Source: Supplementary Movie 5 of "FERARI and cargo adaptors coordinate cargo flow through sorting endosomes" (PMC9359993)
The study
The authors film endosomal vesicles and sorting endosomes in the intestine of living C. elegans and in human cells, and test what the FERARI tethering complex and cargo adaptors do in their interactions.

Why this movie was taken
It is part of the work asking whether the Rab5-positive vesicles seen near sorting compartments are early endosomes. It shows intestinal cells of a living, levamisole-immobilised young adult worm, apparently wild type with no knockdown. GFP-Rab5 (green) marks Rab5-positive vesicles and endosomes; mCherry-SNX1 (red) marks the SNX1 sorting compartment; overlap looks yellow. It is a single merged panel, a small crop from one plane of a fast Airyscan confocal movie, corrected for drift and bleaching, with brightness raised to show faint vesicles. Worm movies were taken at about 1 frame per second (0.5 to 1 s in the methods); the end frames show no clock or scale bar. The sequence is repeated three times, and the authors' arrows point to places of interest.

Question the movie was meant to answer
How do Rab5-positive vesicles move and behave over time, relative to each other and to SNX1-positive compartments?

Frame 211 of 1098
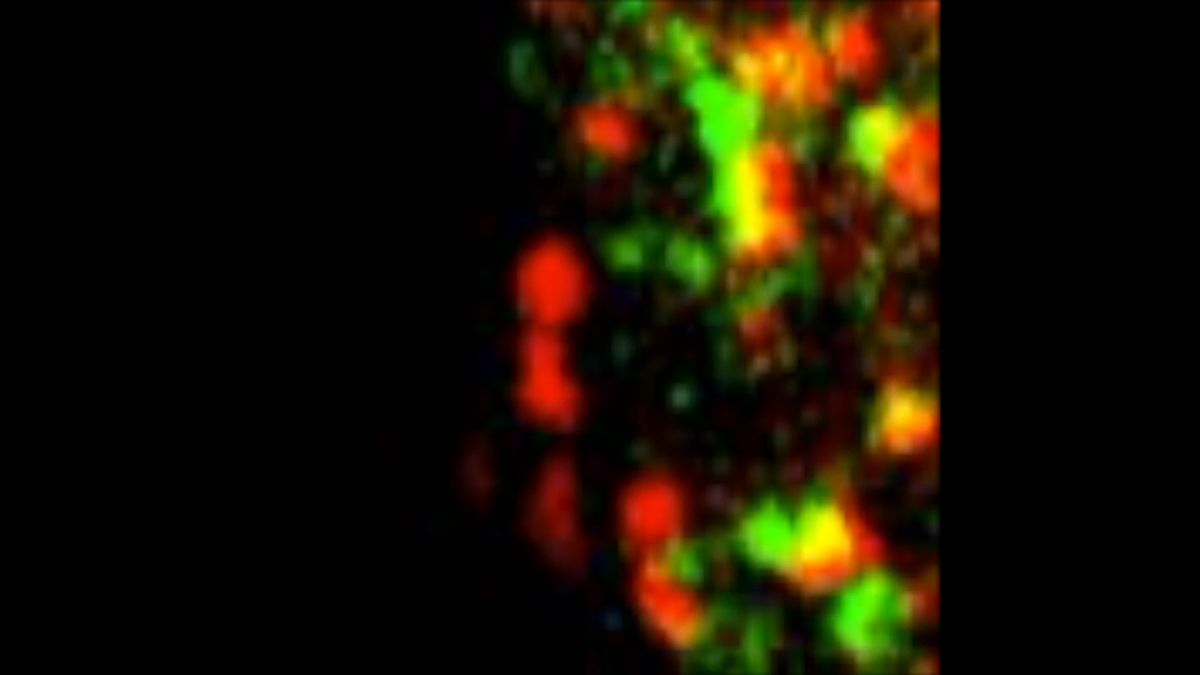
These are intestinal epithelial cells of a living worm, which take up material and send it through endosomes for recycling or degradation. In other work, active Rab5 on early endosomes recruits tethers and the lipid kinase that makes PI3P. SNX1 binds PI3P and curved membrane, and helps form the tubules that carry cargo out of the sorting endosome. Rab5 membrane should therefore feed, or mature into, SNX1 compartments. FERARI is known to tether Rab11 recycling vesicles to SNX1 compartments. The test here is whether small Rab5 vesicles behave like early endosomes, by fusing with each other or with larger endosomes, or only touch SNX1 compartments and leave.

At this moment the network holds a mix of identities. Several large SNX1 compartments near the signal-free border carry little detectable Rab5. Deeper in, an elongated Rab5 body grades through an overlap zone into an SNX1-rich flank, and similar pairs lie below it. These could be single endosomes with separate Rab5 and SNX1 domains, or two organelles pressed together closer than the microscope resolves. Between them, the sparsely labelled cytoplasm holds a few small, faint Rab5 puncta, probably transport vesicles. One frame cannot show whether they are moving, docked or fusing.

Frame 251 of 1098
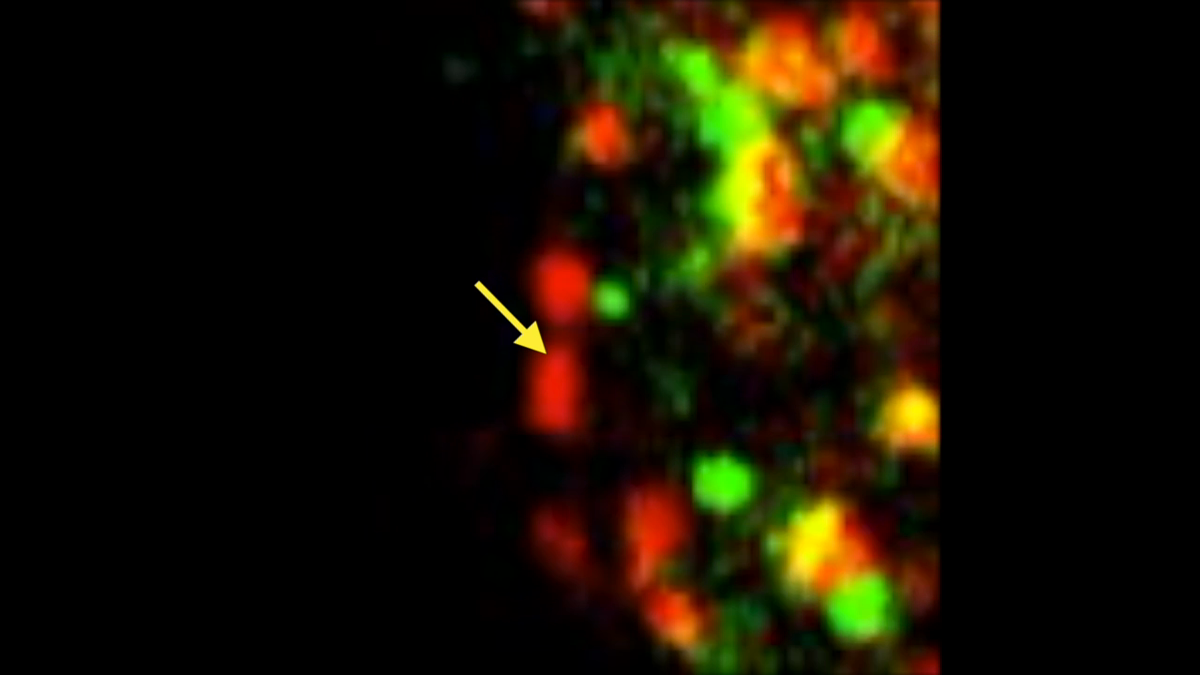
Two small Rab5 vesicles come together beside the upper SNX1 compartment at the border and most likely fuse, as early endosomes do with one another. One faint vesicle crosses the cytoplasm to that compartment's flank; a second, first seen beneath the small SNX1 compartment above, stretches toward it. They form a two-lobed chain, which becomes one compact, brighter vesicle holding about as much Rab5 as the two together, and neither parent stays behind as a bright punctum. Two vesicles docked closer than the microscope resolves would look similar at first, but not through the movements that follow as one sphere. In other work, Rab5 and the CORVET tether promote this homotypic fusion (PMC5651818). The fused vesicle stays against the SNX1 compartment, which gains no lasting Rab5, so that contact looks like tethering; FERARI could be the tether, but nothing here shows that.

Deeper in the cell, the large Rab5 body beside the lower mixed endosome separates and moves away, rounding up and brightening, while that endosome keeps its overlap zone. At least this side-by-side pair was therefore separable: either two touching organelles, or one endosome whose Rab5 domain pinched off. The elongated Rab5–SNX1 pair above stays together, so its identity remains open.

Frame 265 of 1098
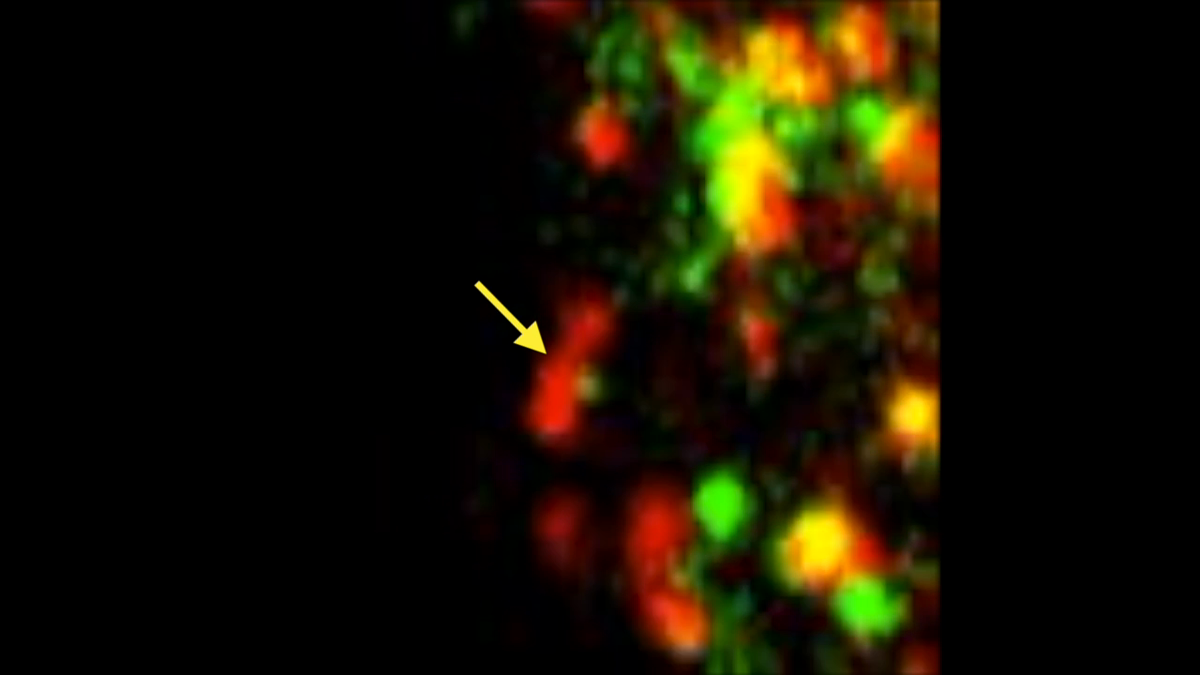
The small Rab5 vesicle does not stay docked at one site: it passes from the upper SNX1 compartment to the lower one while remaining against SNX1 membrane. It first presses into the upper compartment's flank, then overlaps SNX1 signal near the gap between the two compartments, and ends as a fainter punctum beside the lower one. Meanwhile the upper compartment shifts and stretches until the pair looks continuous, through either fusion or close apposition. The vesicle may be carried by this moving membrane, or handed between tethers.

Its dimming could mean that Rab5 is released, that some membrane has merged, or that it is leaving the focal plane. Rab5 does not visibly spread into the SNX1 compartments and a punctum persists, so full fusion is unlikely; brief, partial fusion remains possible.

Deeper in, the separated Rab5 body elongates, then rounds up again next to another SNX1 compartment, without mixing signals.

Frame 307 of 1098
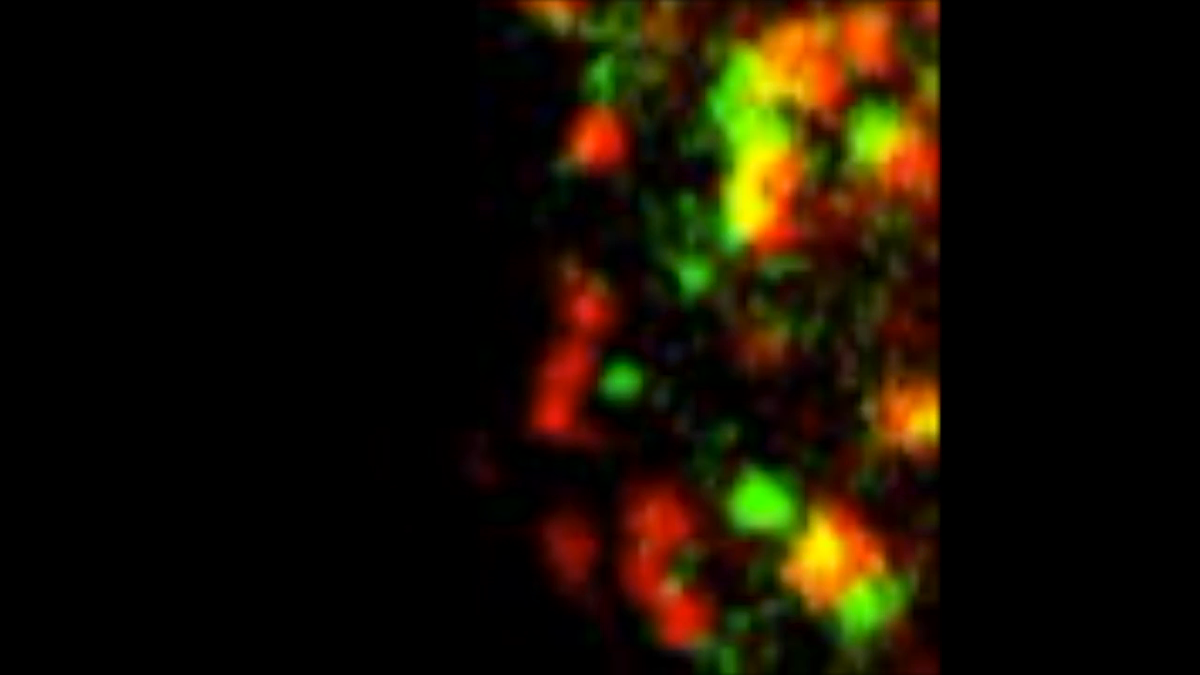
The small Rab5 vesicle finally lets go of the SNX1 compartments after a prolonged contact, about 9 to 18 seconds at the stated frame rate. It slides along their flank with its signal overlapping SNX1, moves slightly off, touches again, and then sits clear of them as a compact, brighter sphere. A vesicle that survives repeated contact and leaves with strong Rab5 signal has not been absorbed, and the compartments have gained no lasting Rab5. Its recovery also weakens my earlier suggestion that dimming meant lasting loss of Rab5 or membrane; a change of focus or reversible Rab5 binding fits better. This is the behaviour called tether-and-release or "kiss-and-run", but a brief fusion pore passing cargo would be invisible with these markers.

The SNX1 pair first looks like one rod, then narrows at its junction while the vesicle is still docked about one vesicle width away on the lower compartment. It was therefore either two apposed compartments or one now constricting, and the vesicle's departure did not trigger the narrowing.

Deeper in, the large Rab5 body presses against its SNX1 neighbour and then moves off toward the mixed endosome, keeping its own identity.

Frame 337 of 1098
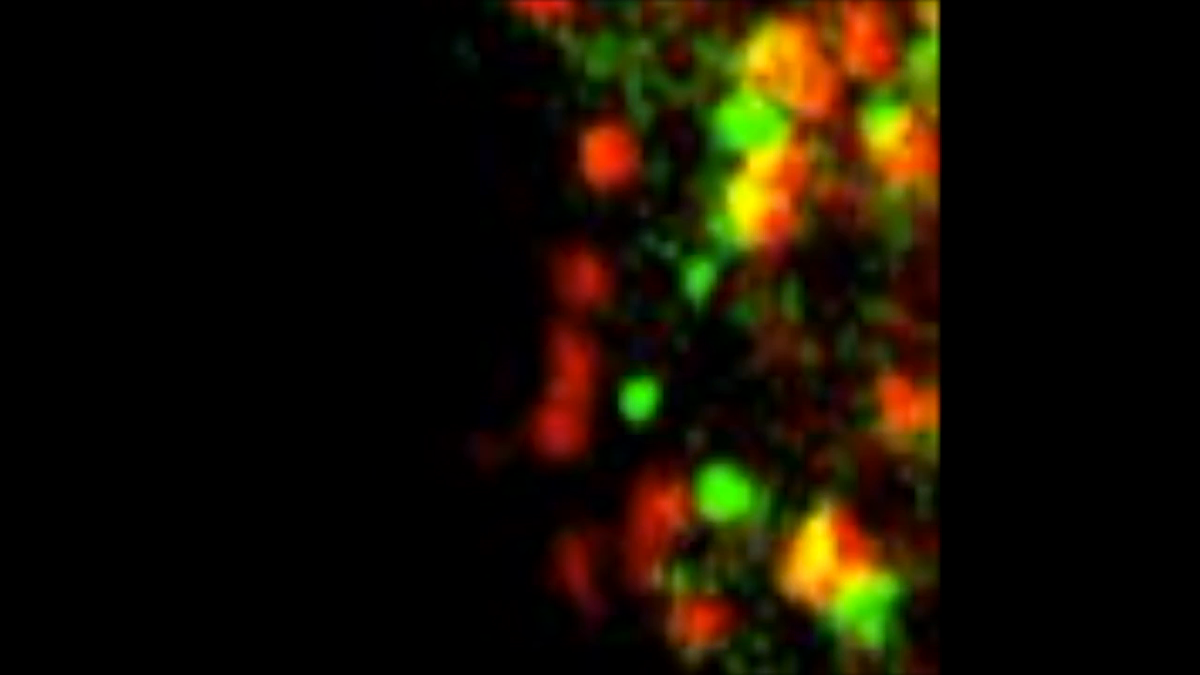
The large Rab5 body makes a second brief contact, this time with the lower mixed endosome. It sends out a Rab5 protrusion that bridges the gap, then retracts, rounds up and moves back against the neighbouring SNX1 compartment. A bridge that lets go without the two collapsing together suggests reversible tethering, although a short-lived fusion pore is possible. A faint Rab5 strand briefly remains beside the mixed endosome; it could be a piece of the bridge that broke off, or an unrelated vesicle.

My previous note called the small vesicle's release too early: it swings back to the SNX1 flank, stretching with its tail pointing away as if pulled, probably by a motor, while still held. Only then does it move off, compact and still strongly Rab5-positive.

In the upper cluster, the elongated Rab5 region gathers into a rounded body between two mixed endosomes, favouring separate apposed organelles there, though it still touches both.

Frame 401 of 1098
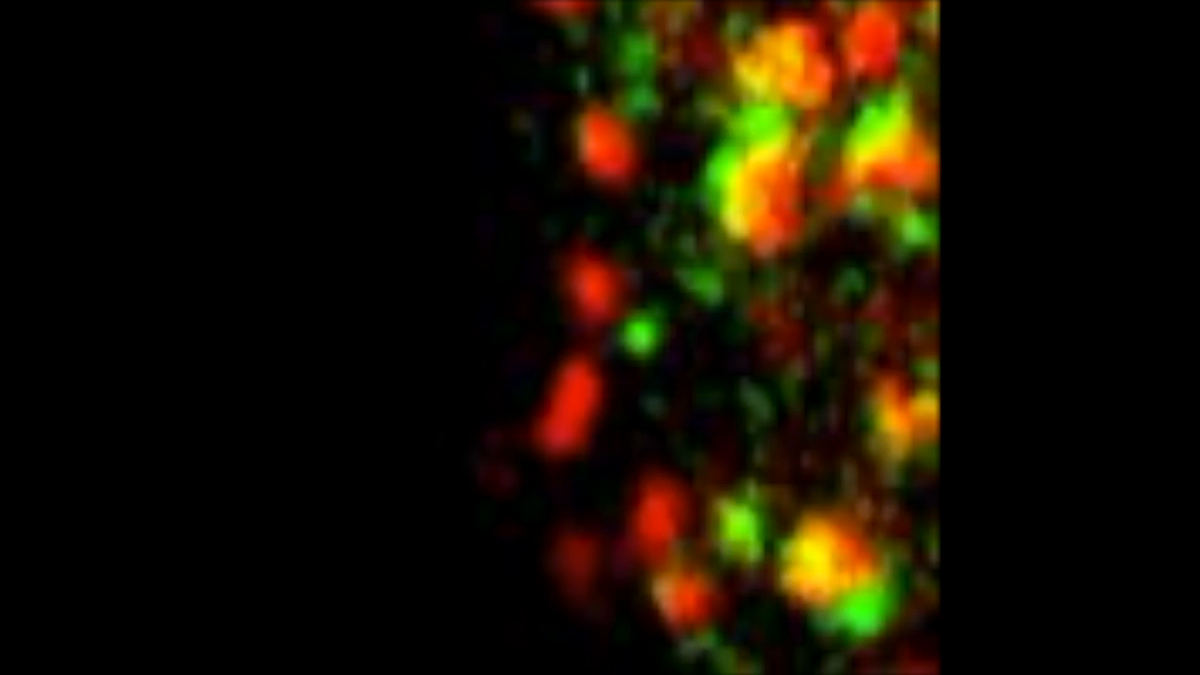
The small Rab5 vesicle has not left for good: it stretches, moves back toward the SNX1 compartments and then lingers at the gap between them. It becomes compact again, shifts first toward the lower compartment and ends close to the upper one. The stretch could be real pulling or fast movement blurred within a frame. Because it keeps its Rab5 and neither compartment gains any, these look like repeated weak encounters, probably motor-driven visits or short tethers, not committed fusion.

The large Rab5 body again presses against its SNX1 neighbour, lets go, and drifts away as a smaller, dimmer and slightly SNX1-tinged body. It may be losing Rab5 while gaining SNX1, as early maturation would predict, but leaving the focal plane or overlapping SNX1 membrane fits equally well.

In the upper cluster, the rounded Rab5 body spreads again along the lower mixed endosome's flank, which weakens my case for separate organelles there.

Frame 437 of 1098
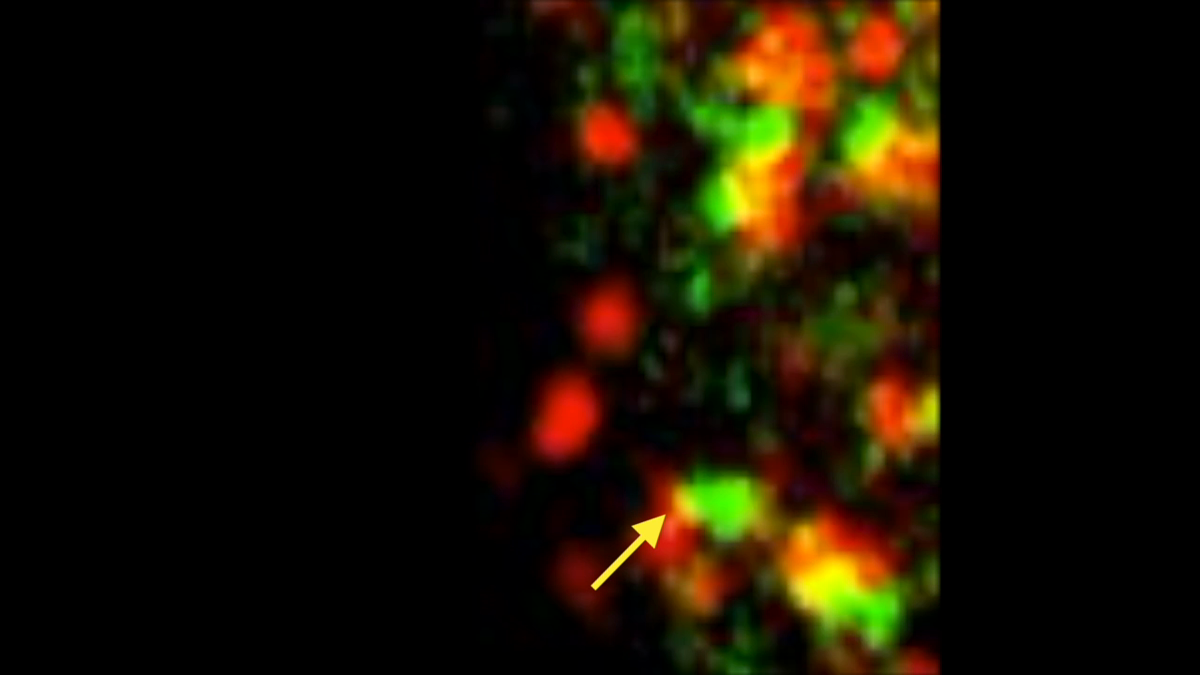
The small Rab5 vesicle leaves the border SNX1 pair and most likely fuses with the large Rab5 body. It lingers near the gap between the two SNX1 compartments, then abruptly stretches, dims and heads toward the body, as if pulled by a motor. In the next image it is gone from its path, and the body has a new lobe on the side facing its arrowed SNX1 neighbour. The body's Rab5 signal jumps in the same step by roughly a fifth to a third, close to what the vesicle carried. Tight docking looks the same until the lobe blends in, and loss from the focal plane would have to coincide with an unrelated widening. The lobe overlaps SNX1 at the interface, so the target is probably a sorting endosome with Rab5 and SNX1 parts, although Rab5 has not spread through the SNX1 neighbour. The vesicle that was released by the border SNX1 compartments is thus taken up where Rab5 is already abundant, as expected of an early endosome.

Before this, the large Rab5 body had recovered strong Rab5 signal, so its dimming was not lasting maturation, as I had suggested; refocusing or reversible Rab5 binding fits better.

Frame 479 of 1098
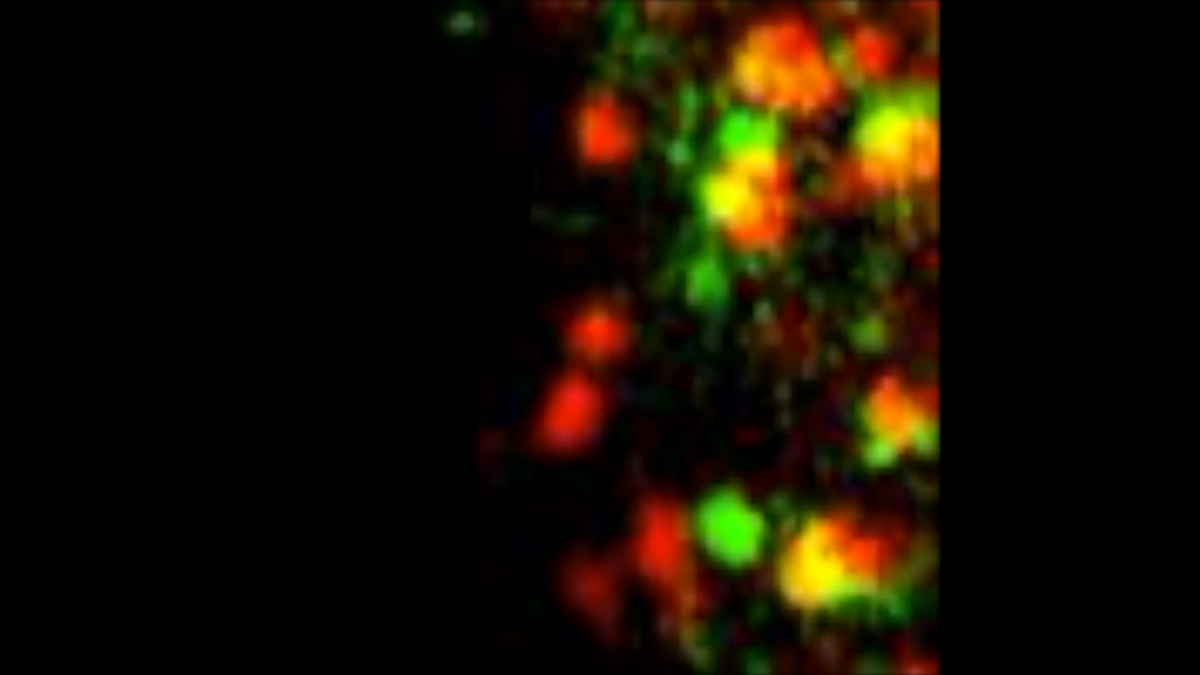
The lobe that the small Rab5 vesicle added to the large Rab5 body blends in, leaving one compact organelle, which completes what looks like fusion. The body keeps roughly a quarter more Rab5 than before the vesicle arrived, and the vesicle does not reappear along its path or at the border compartments. The gain alone would not prove fusion, because the body's brightness has varied as much earlier; the sequence of approach, added lobe, rounding and disappearance makes the case.

The fused body does not merge with its arrowed SNX1 neighbour. It pulls back with a gap between them, presses against the flank again, and then shuttles between two partners. It reaches toward the mixed endosome with a thin Rab5 bridge, next points back toward the SNX1 compartment, and finally rounds up between them. Its strong Rab5 and the unchanged SNX1 neighbour fit repeated tether-and-release, with motors probably pulling it, though cargo passing through a brief pore would be invisible.

Mixing is increasing elsewhere. The lower mixed endosome's Rab5-only lobe fades while its overlap zone persists, and the Rab5 cap on the far upper endosome comes to overlap SNX1 broadly. Fusion or maturation could do this, as could rotation or stacking in depth.

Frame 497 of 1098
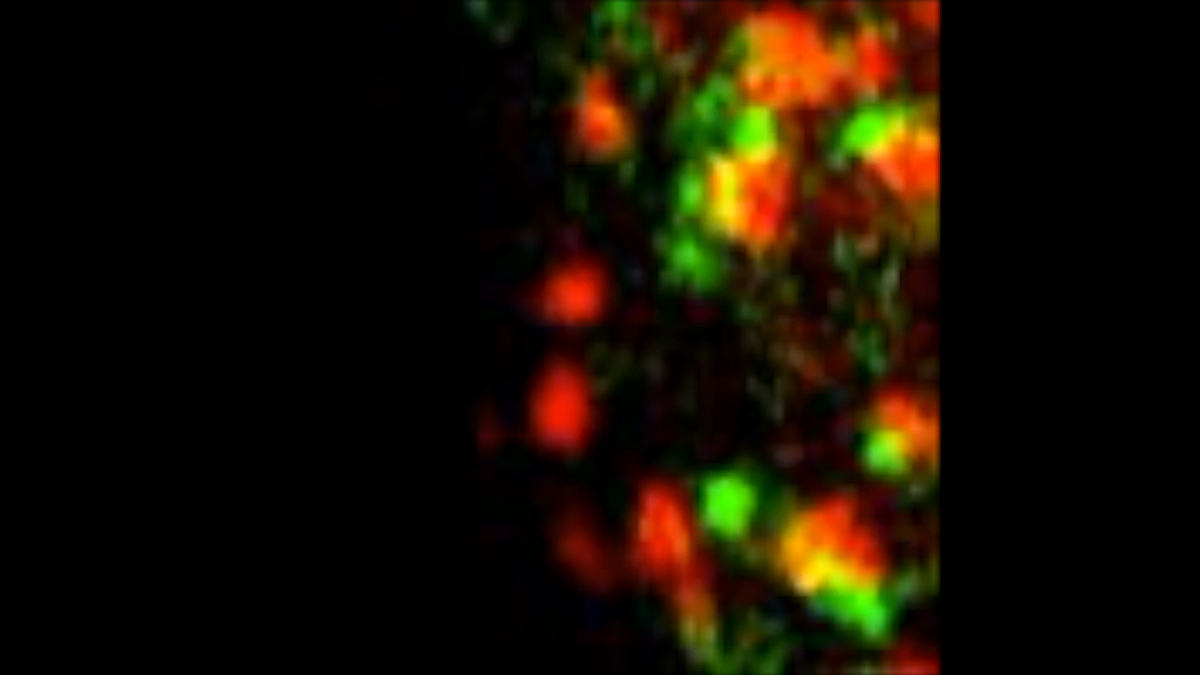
The endosomes re-separate their Rab5 and SNX1 membranes, so the mixing I called increasing in my last note was not lasting. The lower mixed endosome regains a distinct Rab5 lobe on its outer flank over several images as its overlap zone shrinks. The far upper endosome shows its Rab5 cap clearly only in the last step, when the whole field shifts at once and signals change brightness unevenly. Its sudden separation therefore probably owes much to the tissue moving or the focus changing. For the lower endosome, rotation of domains or touching organelles sliding past each other fits; complete fusion or one-way maturation would not readily reverse this fast.

The large Rab5 body stretches toward the mixed endosome, rounds up, then shifts along its SNX1 neighbour's flank. It ends compact and strongly Rab5-positive, and the neighbour has gained no Rab5: another approach without merging.

At the border, the two SNX1 compartments draw close again, and the clear gap between them opens in the same field-wide step, so it need not mean that they actively parted. Faint Rab5 vesicles gather beside the upper mixed endosome, perhaps awaiting capture.

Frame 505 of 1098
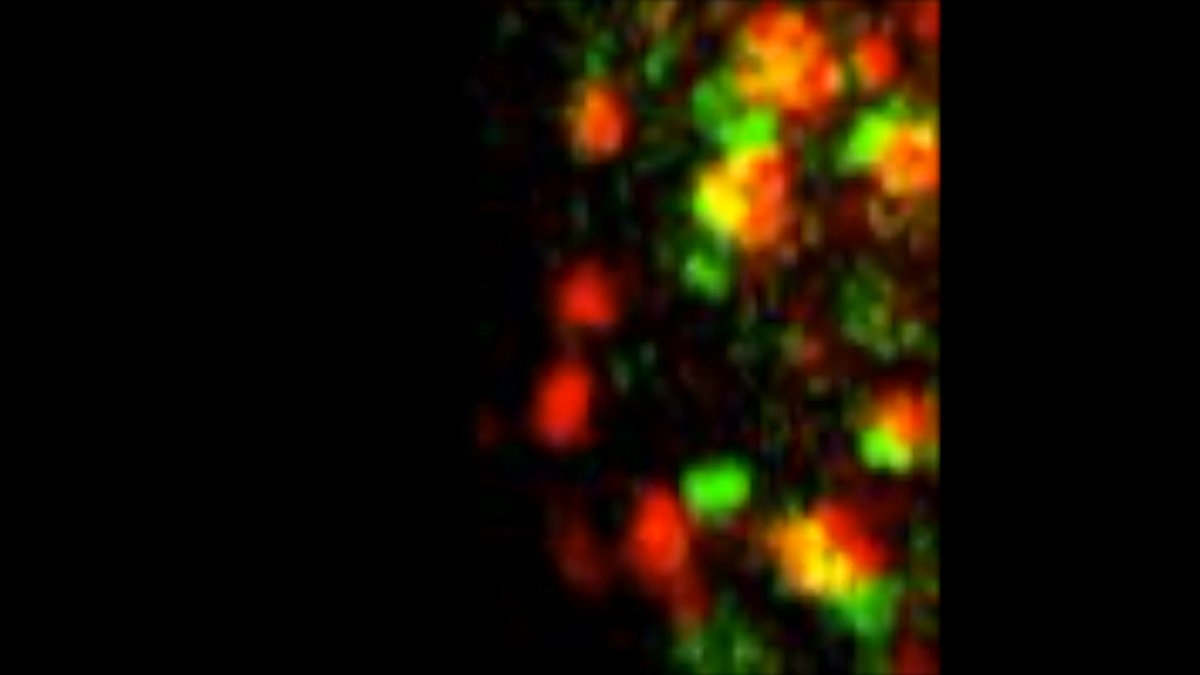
The upper mixed endosome rearranges its Rab5 and SNX1 membranes within a few seconds, and no uptake of a vesicle is established. A faint Rab5 strip lies along its outer flank at first; it dims as the overlap zone broadens, and that zone then bulges outward with a thin Rab5 rim. Capture and fusion of a small vesicle could do this. However, a similar strip had already appeared and blended with the overlap zone on this flank shortly before, so a mobile Rab5 domain, a turning endosome or a small change in depth fits better than a one-time gain of membrane. A second faint vesicle just below stays separate.

The large Rab5 body slides onto the shoulder of its SNX1 neighbour and widens there, again without mixing signals. The lower mixed endosome's Rab5 lobe fades while its overlap zone broadens, reversing the last separation; this back-and-forth still argues against one-way maturation there. The border SNX1 pair remains two organelles.

